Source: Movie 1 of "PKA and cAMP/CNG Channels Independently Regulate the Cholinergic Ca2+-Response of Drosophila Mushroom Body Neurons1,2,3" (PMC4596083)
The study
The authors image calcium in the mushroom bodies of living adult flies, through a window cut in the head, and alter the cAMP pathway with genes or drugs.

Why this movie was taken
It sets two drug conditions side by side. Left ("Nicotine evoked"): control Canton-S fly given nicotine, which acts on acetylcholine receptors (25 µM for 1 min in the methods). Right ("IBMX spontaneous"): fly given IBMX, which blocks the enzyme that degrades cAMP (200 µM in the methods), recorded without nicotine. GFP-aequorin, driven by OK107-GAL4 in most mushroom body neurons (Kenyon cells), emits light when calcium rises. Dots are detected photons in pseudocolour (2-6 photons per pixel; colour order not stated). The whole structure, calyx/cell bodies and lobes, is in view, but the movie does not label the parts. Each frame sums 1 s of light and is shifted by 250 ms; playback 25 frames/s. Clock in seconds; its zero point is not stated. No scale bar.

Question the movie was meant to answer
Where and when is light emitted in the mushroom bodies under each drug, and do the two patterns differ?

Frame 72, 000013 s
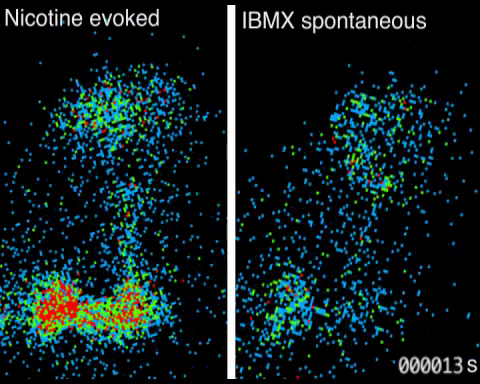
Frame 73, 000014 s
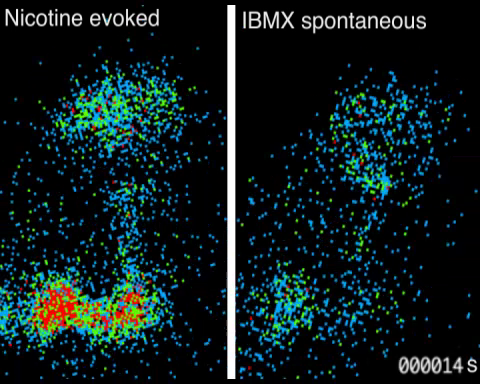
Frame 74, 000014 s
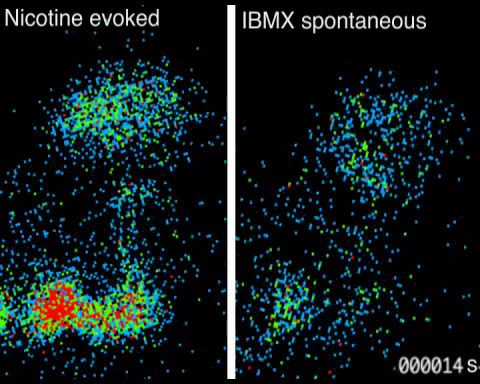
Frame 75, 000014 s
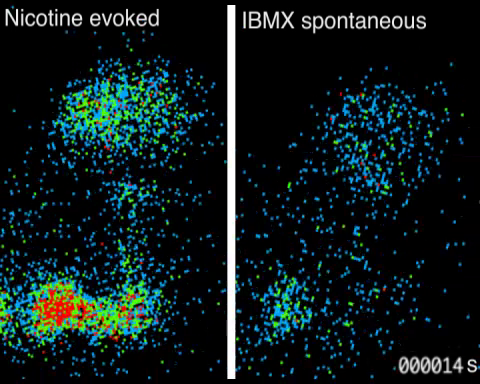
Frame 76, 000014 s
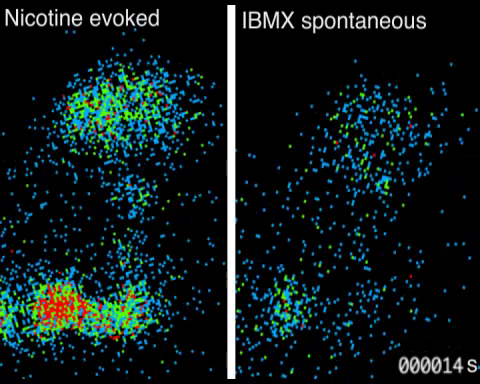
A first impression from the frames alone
The same calyx-to-lobe delay of several seconds occurs in the unprompted IBMX event, so nicotine penetration alone cannot explain it. Seen (notes, and frames 72-88 for the falling phase): under IBMX the calyx/cell-body region peaks near 7 s, the nearer lobe focus at 11 s and the farther one at 13 s, and the compact farther patch outlasts the calyx light until about 15-16 s. Nicotine gives the same order, and the axonal decline repeats it. Established: spikes cross these axons in milliseconds. Inference: no stimulus is washed in to start the IBMX event, so a front of arriving drug is a poor common cause. A slow process within the Kenyon cells is plausible, such as store release spreading along the axon bundle, slow axonal calcium loading during sustained firing, or a slowly building modulatory input. Aequorin's steep calcium dependence could exaggerate the lag by hiding small early axonal rises.

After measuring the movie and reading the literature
Unprompted calcium burst peaks late in lobes
In the one fly shown with IBMX and no nicotine, calcium-triggered light peaked in the input region of the memory centre 4-6 seconds before it peaked in the lobes, although the source paper describes such events as synchronous.

What is missing comes first: there is one filmed IBMX event, no second recording, no blocker and no linear indicator, and the paper's mean of four such flies shows no lobe lag. Any cause is therefore untested.

The first reader claimed that an IBMX event without nicotine shows the same calyx-to-lobe delay as nicotine. In this one fly a delay exists. Calyx light peaks at 6.5 s, the nearer lobe focus at 11.0 s and the farther at 12.75 s; the order survives correction for the display's photon floor. Locally peaked light at the far focus appears only at 10.5-13 s; before that, the pixels beside it are equally bright or brighter. Nicotine gives peak lags of 3.75 and 4.5 s.

The sameness fails. Under nicotine, light slopes down the peduncle with a half-rise lag of 2.5 s. Under IBMX the peduncle region lights within 0.25 s of the calyx and timing then jumps at the lobe. A thin strand appears late, with the nearer focus. But the early light over the peduncle is broad, barely brighter than its right flank, and only 1.2-2.8 times what the nicotine fly shows at matched calyx brightness. It may be largely scatter, so I do not claim that the peduncle itself was synchronous, and a travelling wave is not excluded.

Aequorin matters too. If light rises as calcium cubed, the far-focus half-rise lag falls from 6 to 1.25 s and the near one to 0.5 s, though peak times do not move and the early far-focus light is not local. The firm statement is therefore about peaks, not onset.

Because no nicotine was given, nicotine penetration cannot time this event; that part of the interpretation stands. A slow step in the lobes is plausible: with the same probe, TTX left nicotine responses unchanged and a minutes-late lobe rise needed thapsigargin-sensitive stores (PMC1803028). Nobody tested this for IBMX events.

The paper reports the nicotine delay but calls IBMX events one fast synchronous component, citing this very movie. Its mean has the lobe peaking slightly before calyx/cell bodies, and Fig 4E, with CaM knocked down and nicotine given, looks similar. Fig 5A and Movie 2 show a small lobe lag in mC* flies.

Verdict: a real late lobe peak in 1 of 1 filmed IBMX event, in conflict with its own description and possibly atypical. Re-timing the four recorded events by region would decide.

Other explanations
1) Nicotine penetration as shared sole cause: excluded for the IBMX fly because none was given; about 7% (mislabelling or unstated exposure). As contributor to the nicotine slope: about 50%; the paper cites slow perfusion kinetics. The mC* fly, given nicotine, has no peduncle-region lag, but its genotype differs and its display saturates.
2) Uneven arrival of IBMX itself: incubation was 10 min (text) or 25 min (legend), and the event's time after application is not given. About 10%.
3) One calcium wave along the axons in both flies. For: nicotine slope. Against: IBMX timing jumps rather than slopes. But if early peduncle light is scatter, this cannot be excluded: about 20%.
4) Early IBMX peduncle light is calyx scatter or blur. For: broad, barely local, and only 1.2-2.8 times the nicotine ratio at matched brightness. Against: consistently higher over rows 180-260. About 45%. It does not remove the late lobe peak.
5) Aequorin nonlinearity exaggerates the onset lag. Strong for the near focus. For the far focus the collapse at n=3 rests on early light that is not local. Contributor: about 50%; sole cause of the late peaks: about 5%.
6) Display threshold: rejected as cause by inversion.
7) Circuit or modulatory input to lobes: untested, about 20%.
8) Focus or movement: about 8%.

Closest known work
Nearest: PMC1803028 (opened). Same probe and driver: nicotine or acetylcholine gives an early calyx/cell-body rise, then a secondary lobe rise a mean of 8 min later, sequential across lobes, thapsigargin-sensitive, TTX-insensitive. Same: late lobe calcium. Differs: minutes, agonist given, no IBMX. It also mentions non-induced activity in all mushroom body parts (data not shown).
PMC4596083 (source, opened): nicotine lobe delay reported; IBMX events called synchronous.
PMC5960692 (opened, passages): odour-evoked calcium differs between Kenyon dendrites and somata; no calyx-lobe onset comparison, no IBMX.
PMC7541083 (abstract only): localised inhibition lets Kenyon compartments differ.
LEFT AS NEW: one filmed IBMX-only event whose lobe light peaks 4.5-6.25 s after calyx light, against the paper's description. My searches showed no such report, in titles and abstract openings only.

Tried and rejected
- Continuous calyx-to-lobe slope in the IBMX fly: not found.
- My earlier reading that scatter could not explain the early peduncle light (ratio 0.68 against 0.19 at the same clock): withdrawn. At matched calyx brightness the gap shrinks.
- My earlier claim that IBMX peduncle and calyx rise together as tissue: narrowed to light over the peduncle region.
- Half-rise lag as evidence of calcium onset: weakened by power-law linearisation.
- Near-focus half-rise is ill-defined (6.5-9.4 s).
- Movie 2/3 controls as replicates: rejected.
- Colour-to-photon mapping is my assumption; inversion uses only lit/unlit pixels and Poisson counts, so absolute values are approximate.
- Bootstrap covers pixels within a fly, not flies.
- NMF (peaks 6.25, 9.0, 12.25 s; 97% of squared signal) is descriptive; component number was chosen by me.
- Centre-minus-flank in mC* and Movie 3 was ambiguous and not used.
- Speed in micrometres not given; movie scale uncertain.

